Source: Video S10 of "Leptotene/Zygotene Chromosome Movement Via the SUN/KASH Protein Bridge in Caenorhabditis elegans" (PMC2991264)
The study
The authors film SUN-1::GFP, a tagged inner nuclear envelope protein, in germline nuclei of live adult C. elegans hermaphrodites (levamisole-treated) during early meiotic prophase, and compare wild type with meiotic mutants. SUN-1 forms aggregates at the nuclear envelope, thought to mark attached chromosome ends: small ones (foci) likely single ends, large ones (patches) likely several.

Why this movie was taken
HTP-1 is a lateral element protein of the synaptonemal complex that also licenses synapsis; htp-1(gk174) mutants synapse with wrong partners. Here SYP-1, a central region component, is also depleted by RNAi, to test the contribution of synapsis. Nuclei are from the proximal part of the gonad zone with SUN-1 aggregates; another movie covers the distal part. Three panels show three separate enlarged nuclei, in greyscale (bright = SUN-1::GFP). The methods give maximum projections of 1 µm sections, every 5 s for 15 min; the file has 90 frames, so its frame interval is unsure. Scale bar 2 µm.

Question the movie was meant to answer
How do SUN-1 aggregates behave in these nuclei over time, in number, position, movement, and any merging or separating?

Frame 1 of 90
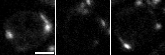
These germline nuclei are in early meiotic prophase, when each chromosome must find its homologue. SUN-1 spans the inner nuclear membrane and joins ZYG-12 in the outer membrane. Work in C. elegans shows that this bridge links chromosome ends, mainly at their pairing centres, to dynein and microtubules outside, so cytoplasmic force can drag the ends along the envelope. Ends that meet share a SUN-1 patch, then separate or, once matched, are stabilised by synapsis. Here HTP-1, which licenses synapsis, is missing and SYP-1 is depleted, so the synaptonemal complex should largely fail to form; the movie asks whether attached ends still move, join and part without it.

At the start, SUN-1 is already concentrated into a few aggregates, with only a faint rim of unclustered protein around the left nucleus. That nucleus carries two large patches on nearly opposite sides, so its ends are not all gathered in one place. One patch has a tail about 1.5 µm long, and the right nucleus has a bright patch with a shorter tail plus a rounder, separate aggregate. The tails could be SUN-1 drawn out under pulling, or several foci in a row; one frame cannot decide. The middle nucleus shows dimmer, smaller aggregates. Signals along the panel edges may belong to neighbouring nuclei.

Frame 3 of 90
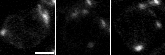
The chromosome-end attachments are still being moved, so losing HTP-1 with SYP-1 depleted has not switched off pulling along the envelope. In the right nucleus the bright patch travels about 1.2 µm, mostly in the second frame step, while the aggregate on the nucleus's side barely shifts. That rules out simple drift of the whole nucleus and suggests separate groups of ends feel different forces, probably from dynein outside. The patch's trailing tail shortens, then disappears, as if SUN-1 or a lagging focus had caught up with it.

In the left nucleus, the tail briefly becomes a distinct focus separated from its patch. The patch then stretches and its brightest part runs about 1 µm along the rim toward that focus, so the two look continuous again. This favours a separable end or small group of ends there, though overlap in the projection could mimic rejoining. The opposite patch shifts about 0.7 µm. In the middle nucleus, the diffuse upper cluster resolves into two aggregates about 1 µm apart, consistent with separation.

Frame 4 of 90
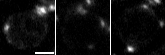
Chromosome-end attachments are moving in different directions on the same envelope, and some are regrouping. In the left nucleus the two large patches, each shifting about 0.6-0.7 µm, travel in opposite senses around the rim and end nearer each other, while the far rim stays put. Rotation of the whole nucleus cannot explain that, so each group probably feels its own dynein pull. The larger patch also contracts from a long streak into a compact, brighter mass as its tail disappears, suggesting that ends strung out along the envelope have gathered, although a tilted view could also shorten it. A bright aggregate now beside it may belong to a neighbouring nucleus.

In the middle nucleus the two separated aggregates become one cluster again, so that parting was brief or only apparent in projection. In the right nucleus the bright patch reverses, running back about 0.9 µm over most of the path it had just covered, while the other aggregates shift about 0.3 µm the opposite way. A little rotation could contribute, but not the threefold difference in step. Mobility and grouping therefore persist with synapsis presumably blocked.

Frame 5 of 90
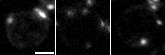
The ends keep being pulled, and their grouping proves reversible within a single frame step. In the middle nucleus the dim cluster divides again into two aggregates, now about 1.6 µm apart, wider than before. This second parting makes real separation more likely than a projection effect, so these ends meet without staying together. Aggregates in wild-type nuclei also fuse and separate (PMC3591285), so the parting alone does not report a lack of synapsis.

In the left nucleus the large patch that had just compacted is drawn out again into a streak about 1.3 µm long, so the earlier gathering was not stable. Pulling on one part of it is a plausible cause, though the patch may also be seen more edge-on. The opposite patch slides another 0.8-0.9 µm along the envelope. Both patches now move in the same sense around the rim, so some nuclear rotation could contribute here.

In the right nucleus the bright patch reverses once more and makes its longest step so far, about 1.5 µm, staying compact, while the side aggregate shifts only about 0.3 µm. The upper aggregate slides about 0.9 µm in the opposite sense around the nucleus, which again points to locally applied force.

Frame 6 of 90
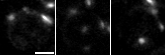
The attached ends now part in two nuclei, showing again that groupings here do not lock. In the left nucleus the large patch loses its trailing end: the patch slides another 0.6 µm or so along the rim, while a dim focus appears about 2.4 µm behind it, with faint SUN-1 signal along the envelope between them. The focus is probably the former tail, pulled the opposite way, which supports a separable end or small group rather than merely a stretched patch.

In the middle nucleus one of the two parted aggregates seems to have run about 1.9 µm across the nuclear face, while its former partner shifts about 0.3 µm. Its identity is inferred, since a different aggregate could have moved there and the original been lost from view.

In the right nucleus the bright patch nearly stops, at about 0.2 µm, after its long step, whereas the side aggregate moves about 0.5 µm and lengthens. Movement is therefore intermittent, perhaps as motors engage and release.

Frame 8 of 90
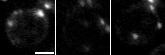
The envelope's attachment groups are being pulled intermittently and can reverse course, so they are not locked in place with synapsis presumably blocked. In the left nucleus the large patch first creeps forward about 0.4 µm, then runs back about 1.1 µm along the rim, rounding up from a streak into a compact mass; a partly edge-on view may exaggerate the rounding. The separated focus keeps moving away from it at first, confirming that it is distinct, then appears as two faint spots, perhaps single ends. In the last step the opposite patch turns in the same sense by only about 0.5 µm, so nuclear rotation may contribute but cannot explain it all.

Above the middle nucleus an aggregate travels about 1 µm toward another, narrowing their gap from about 1.8 to 0.8 µm without merging. The partner lies about 1 µm outside the visible rim, so it probably belongs to a neighbouring nucleus and this is not clearly a meeting of ends within one nucleus. The central aggregate fades, probably leaving the sharpest focal planes or dispersing. In the right nucleus the slowed bright patch resumes, moving about 0.6 µm in one step, while the side aggregate barely moves.

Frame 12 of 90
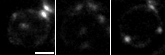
The chromosome-end groups keep making short excursions and reversing, with no encounter lasting. In the left nucleus the large patch drifts about 0.6 µm farther the way it had been going, stretches, then runs about 1 µm the other way in one step. A dim focus trails it, then disappears, probably a lagging end that rejoined or was lost in the patch's glare. The opposite patch creeps along the rim and then vanishes there as a weaker aggregate appears about 1.4 µm away on the nuclear face. This is probably the same group pulled across the surface, though its identity is inferred.

Above the middle nucleus the two aggregates that had approached each other draw apart to 1.1-1.4 µm without merging, and both stay visible; at least one probably belongs to a neighbour. In the right nucleus an upper aggregate appears to slide toward the side aggregate and back, while the patch on the nuclear face reaches the rim. Reversals fit fluctuating, possibly opposed motor pulls, although no motor is imaged here.

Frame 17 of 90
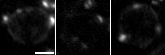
The chromosome-end groups are still being dragged in bursts, and an encounter again fails to hold. In the left nucleus the weak aggregate on the nuclear face closes from about 1.5 to 0.8 µm on a small rim focus, then runs about 1.2 µm away in one step to the opposite side of that focus. The large patch, nearly still meanwhile, stretches and moves about 1.2 µm over the last two steps. Both now sit at bulging sides of the envelope, which may be deformed by outward pull.

In the right nucleus the upper aggregate jumps about 1.4 µm around the rim in the last step as the side aggregate moves back about 0.9 µm in the same sense. The bright patch stays put, so whole-nucleus rotation cannot explain this. Beside the middle nucleus one aggregate covers about 2 µm in three similar steps before being lost at the edge. It ends about 1 µm outside that nucleus's visible rim, so it may be an end group of an overlapping neighbour; in either nucleus its steady pace suggests sustained motor engagement. Another aggregate, on the middle nucleus's side, reverses.

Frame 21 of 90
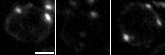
The attached ends still move in bursts, and one fusion now looks likely. In the left nucleus the aggregate that had overshot the small rim focus holds its place while that focus fades and the aggregate brightens and broadens, probably because the focus joined it. It then runs back about 1.5 µm in the last step, compact again. The pointed corner it occupied softens as it leaves, but that side of the envelope stays extended without a bright aggregate, so force at this attachment is at most part of the cause. The large patch shifts only about 0.3 µm in that step, so its ends are not pulled equally.

In the right nucleus the upper and side aggregates converge along the rim from about 3.3 to 1.5 µm, then retreat to 2.1 µm, joined by a faint line of envelope SUN-1. The bright patch barely moves until a late 0.3–0.4 µm drift. In the middle nucleus the brightest aggregate advances about 0.8 µm, then apparently reverses 1.6 µm, while two faint ones draw to about 1 µm without merging.

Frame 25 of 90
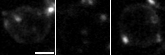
The fusion inferred earlier in the left nucleus now looks temporary: its aggregate separates into two spots about 0.6 µm apart, one staying near the rim while the other moves about 0.6 µm farther onto the nuclear face. The rim spot then fades, so its fate is unclear. These ends probably share SUN-1 briefly without becoming locked together. The large patch barely moves, then slides about 0.9 µm over two steps to a pointed corner of the envelope, consistent with outward pull, though a neighbour's signal overlaps it there.

In the right nucleus the upper and side aggregates travel the same way around the rim while the bright patch stays nearly fixed after a small first shift. The side aggregate covers about 1.2 µm in its last step; the upper one broadens and dims, perhaps as SUN-1 disperses or focus is lost.

In the middle nucleus the brightest aggregate stretches along its path, then compacts, as if its rear caught up. A faint one approaches it to about 1.5 µm and retreats.

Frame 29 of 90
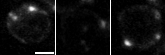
The large attachment group in the left nucleus is pulled abruptly away from its corner. It lingers there, then draws into a streak as it moves about 0.5 µm, and in the last step runs about 1.6 µm along the rim, compact again, with a faint arc of envelope SUN-1 behind it. The corner it leaves rounds off, which fits an envelope drawn out by force at the attachment. The group does not stand beyond the rim at its new site, so attachment and bulging do not always go together. The smaller group scarcely moves in that step, so whole-nucleus rotation cannot explain the run. That group had been approaching a rim spot, closing from about 1.5 to 0.4 µm, but the two remain a doublet, now about 0.6 µm apart.

In the right nucleus the bright patch briefly shows a second lobe, then looks single again, probably ends separating and regrouping. The side aggregate fades into a rim streak, then reappears compact, by regathering or refocusing. The middle nucleus's brightest aggregate makes one 0.6 µm jump, then pauses.

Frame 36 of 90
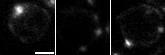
The two SUN-1 groups followed in the left nucleus now meet and apparently merge, the largest regrouping there so far. The large patch does most of the travelling, moving about 0.4 µm per step along the rim toward the smaller doublet, then 0.8 µm in one step. A side lobe, probably the incoming inner spot, is absorbed, and the rim spot is lost shortly after. One broad patch then moves back about 0.6 µm without separating, so the ends are probably moving together. Overlap in projection remains possible, and three frames cannot show that the union is stable.

In the middle nucleus an encounter fails: the brightest aggregate runs in, fastest at 1.3 µm in one step, comes within about 0.8 µm of another, then retreats to 2.4 µm. In the right nucleus the bright patch briefly shows two lobes again but stays anchored, while the side aggregate disperses along the rim and recompacts about 0.8 µm away. Grouping is thus still possible with synapsis presumably blocked, but often fails to last.

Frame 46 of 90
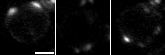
The union in the left nucleus proves temporary, so the merged ends were gathered but not locked. The patch leaves a faint focus about 1.2 µm behind, broadens into two lobes, then divides into two substantial patches. They stay about 1-1.4 µm apart, linked at times by weak envelope SUN-1, before the gap widens to about 2.6 µm. In that last stretch both move in opposite directions along the rim, suggesting that opposing pulls drew the groups apart.

The middle nucleus completes a similar cycle. Its two aggregates, which had failed to meet earlier, now converge, the brighter one covering about 2 µm over two steps. They form one streak, which compacts briefly and then splits into two about 1.2 µm apart.

In the right nucleus the bright patch slides about 1 µm along the rim, then returns more slowly, so it was not permanently anchored. The side aggregate is lost at the edge; weaker signal on the nuclear face and later near the rim may be the same group. With synapsis presumably blocked, ends still meet and share SUN-1, but these meetings remain reversible.

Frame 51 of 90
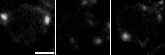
The attachment groups are now being driven far apart, completing the breakup of the left nucleus's merged patch. Its two products leave in opposite senses around the rim, widening their gap from about 2.5 to 4.5 µm, until they lie on nearly opposite sides. They move at different moments: one shifts about 0.8 µm and briefly shows two lobes, then almost stops while the other runs about 1.5 µm in one step, trailing faint envelope SUN-1. This argues against nuclear rotation and for independent, intermittent pulls, probably by dynein.

In the middle nucleus the pair reunites briefly as a streak, separates by about 0.9 µm, closes again to about 0.7 µm as a lopsided doublet, then parts to 2.7 µm as the brighter aggregate apparently covers about 2 µm in a single step. The right nucleus's bright patch barely shifts but rounds and dims, perhaps as SUN-1 spreads or focus changes, while the side aggregate climbs about 1.5 µm toward the upper one without meeting it. Once-shared groups can therefore separate widely, but wild-type aggregates also fuse and separate (PMC3591285), so this alone does not show that missing synapsis let them go.

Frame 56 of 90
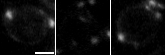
The attachment groups in the left nucleus stay apart, still under pulls that start, stop and reverse. Its right-hand patch runs back about 0.8 µm toward a faint rim focus and draws into a streak whose tail reaches it. The patch pauses for one step, then runs about 1.3 µm away, leaving the focus nearly in place about 1.8 µm behind. The focus is probably a lagging end or small group that was touched but not captured. Where the patch stops, the envelope bulges outward, again consistent with force at the attachment. The opposite patch moves only about 0.1 µm during that run.

In the right nucleus the patch recompacts at once, so its dimming was temporary. It slides about 0.7 µm along the rim, lingers, then mostly returns in one step. The upper and side aggregates close from about 1.9 to 1.4 µm without merging; the bright cluster outside them probably belongs to a neighbour. The middle nucleus's brightest aggregate shifts little and meets no partner.

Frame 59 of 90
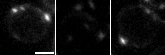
The two large groups in the left nucleus now converge along the same side of the envelope, narrowing their gap from about 4.6 to 3.5 µm. They travel in opposite senses around the rim, again ruling out rotation alone. The right-hand patch creeps 0.2-0.3 µm per step toward the faint rim signal it had left behind. The opposite patch advances in two similar steps, shows two lobes, looks single, then nearly stops as a smaller focus appears about 0.8 µm ahead of it. That leading focus is probably an end or small group pulled out of the patch. The nucleus also becomes rounder as both patches leave its bulging sides, supporting force-driven deformation.

In the right nucleus the side aggregate fades into a rim streak, perhaps as its SUN-1 disperses, while the upper one moves about 0.5 µm toward it. The bright patch mostly holds. In the middle nucleus the brightest aggregate jumps about 0.8 µm between pauses, without merging.

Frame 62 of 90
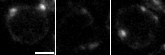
The large groups in the left nucleus stop short of meeting. The right-hand patch runs about 0.7 µm along the rim, slips back slightly, then runs another 0.8 µm, ending compact at an outward-pointing part of the envelope. The gap narrows from about 3.5 to 3.0 µm, then holds near 3.1. The leading focus advances to about 1.1 µm from the opposite patch, then vanishes as that patch broadens. Its parent group probably drew it back, though the focus may have dispersed or left focus.

In the middle nucleus the brightest aggregate pauses, runs about 1.2 µm in one step, then elongates in place. Another aggregate, probably the faint one on the far side, jumps about 1.4 µm toward it, leaving them about 1.1 µm apart and unmerged. Each partner moves at a different moment, fitting independent pulls.

In the right nucleus the streaked patch rounds up as it slides about 0.6 µm. The side aggregate recompacts, so its SUN-1 had not dispersed for good, while the upper one draws away from it, from about 1.0 to 1.7 µm.

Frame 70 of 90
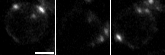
The attachment groups in the left nucleus now make the near-meeting they had stopped short of, and it fails. Its left-hand patch breaks up: a dim focus first splits off, then the rest runs about 1.7 µm along the rim in one step, so some ends were evidently not pulled along. The right-hand patch then runs about 1.3 µm in the next step to meet it, stretching as it goes. They come within about 1.3 µm, then part to 2.7 µm. A dim focus later lies about 1.1 µm from the right-hand patch after a jump of about 1.2 µm across the nuclear face, probably the one left behind, now moving the opposite way from its parent. The right-hand patch ends as a bright, narrow streak, probably regathered SUN-1.

In the right nucleus the upper aggregate first runs out along the rim, widening its gap from the side aggregate to about 2.9 µm, and the two then close to 0.8 µm, still unmerged. The bright patch holds, then shifts about 0.9 µm in one step and compacts. The middle nucleus's brightest aggregate nears another at the edge, perhaps a neighbour's, without merging. Encounters remain frequent but unfixed.

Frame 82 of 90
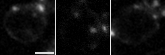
Encounters between attachment groups still end in separation in the left and right nuclei. In the left nucleus the left-hand patch runs about 1.2 µm toward the other over two steps, narrowing the gap from 2.7 to 1.4 µm, then goes back about 1.7 µm. The right-hand patch spreads for a moment into several spots, regathers and retreats too, so the gap reaches 3.2 µm. A small focus, probably the one left behind earlier, appears on that patch's far side, seems to be absorbed as the patch broadens, then re-emerges about 1.1 µm away and fades, as if ends were captured only briefly.

In the middle panel two aggregates close to about 0.7 µm with blurred overlap, then part to 1.6 µm; one moves about 1.1 µm toward the nuclear face. The outer one stays nearly 1 µm outside this nucleus's rim and probably belongs to a neighbour, so the overlap need not be a meeting of ends. In the right nucleus the upper and side aggregates touch as a doublet about 0.5 µm apart, then separate to 2.2 µm. The bright patch, long slow, moves at least 1 µm along the rim, then partly returns. Motors probably still pull, but neither they nor synapsis can be seen here.

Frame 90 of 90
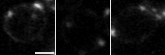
The attachment groups are still meeting and parting as the film ends. In the left nucleus the two patches close from 2.7 to about 1.5 µm, hesitate, then separate to about 3.5 µm. Most of that comes from one run of about 1.3 µm by the left-hand patch, while the other moves about 0.5 µm in the opposite sense, as expected for separate pulls. A small final return leaves them 3.1 µm apart. A faint focus on the nuclear face hardly moves, so some ends may be under little pull.

In the middle panel two aggregates near 1 µm apart separate in bursts to 3.3 µm, in opposite directions, but one ends more than 1 µm beyond this nucleus's rim and is probably a neighbour's. In the right nucleus the bright patch slides about 1.3 µm, pauses, then returns; SUN-1 spots line up between the upper and side aggregates, though a neighbour's signal overlaps there.

Across the movie, ends evidently cluster and move without lasting union. That fits motor-driven movement that continues with synapsis presumably blocked. Because wild-type aggregates also fuse and separate (PMC3591285), it does not by itself show what synapsis would have added.

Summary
In early meiotic prophase, *C. elegans* chromosome ends attach through SUN-1 and ZYG-12 to motors outside the nucleus, which pull them along the envelope in search of homologues; this is known from other work. Here the ends apparently kept moving throughout, with HTP-1 absent and SYP-1 depleted. Groups moved independently: a typical frame step was about 0.25 µm, broken by bursts of 1-1.5 µm, then pauses or reversals. Such bursts equal 200-300 nm/s at 5 s per frame, or half that if the file spans 15 min; dynein-dependent runs average 190 nm/s (PMC3649994). In the left nucleus, two groups merged by frame 36 (about 3 min at 5 s per frame, or 6 min if the file spans 15 min). They split by frame 46 and lay on nearly opposite sides by frame 51. Near-meetings by frames 70, 82 and 90 (about 6-7.5 or 11.5-15 min) also failed. The middle nucleus's aggregates merged for about four frames and parted by frame 46. The right nucleus's bright patch reversed repeatedly early on, then alternated long pauses with slides, while its upper and side aggregates touched and separated by frame 82. Motor pulling would explain the movement, but motors and synapsis were not imaged.

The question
SUN-1 aggregates stay few: usually two large patches plus zero to two foci in the left nucleus (one patch while merged), two to four dimmer aggregates in the middle, and one bright patch with about two weaker aggregates in the right. They travel along the envelope and change partners without an evident lasting fall in number. Frames 29-51 show merging and separation best; frames 3-8 and 56-90 show independent movement and failed encounters. The movie answers clearly that movement persists, but only partly how often groups fuse, because projection hides depth, faint foci vanish and neighbours overlap; several apparent encounters beside the middle nucleus probably involve a neighbour's aggregates. Reversible grouping is not special to these nuclei. The study's wild-type movie gives a similar typical step and at least as many mergers and splits per aggregate, and others report fusion and separation in wild type (PMC3591285). The movie therefore cannot isolate synapsis's contribution without quantified matched controls and evidence of SYP-1 loss.

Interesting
First, the left nucleus's envelope bulges where patches sit on opposite sides (frames 17-20 and 51-56, patches mostly 0.2-0.45 µm beyond the fitted rim) and is rounder when they are merged or have moved off (frames 39 and 58-59). Attachments may transmit enough force to deform the nucleus. The link is imperfect: one side stayed extended after its group left (frames 21-27), and the patch caused no bulge at frame 29. In lamin-depleted *C. elegans* germlines, dynein and the SUN-1/ZYG-12 bridge promote nuclear collapse (PMC10337908). I am only moderately confident; outlining the envelope with an independent marker, with and without dynein depletion, would test it.

Second, groups in one nucleus differ in mobility: the right nucleus's bright patch lingered (frames 12-36) while the side aggregate moved. Motor engagement may vary locally, or larger groups may face opposing pulls. The difference is clear, its cause uncertain; imaging dynein or microtubules with SUN-1 would help.

Third, patches leave foci behind, and aggregates fade into rim streaks and then recompact (frames 29-36, 46 and 59-70). Ends may slip from a group, or SUN-1 may exchange with the surrounding envelope. I am fairly sure of the foci, less so of dispersal, which focus changes could mimic. Labelling pairing centres and photoconverting one patch in fast three-dimensional movies would separate these explanations.

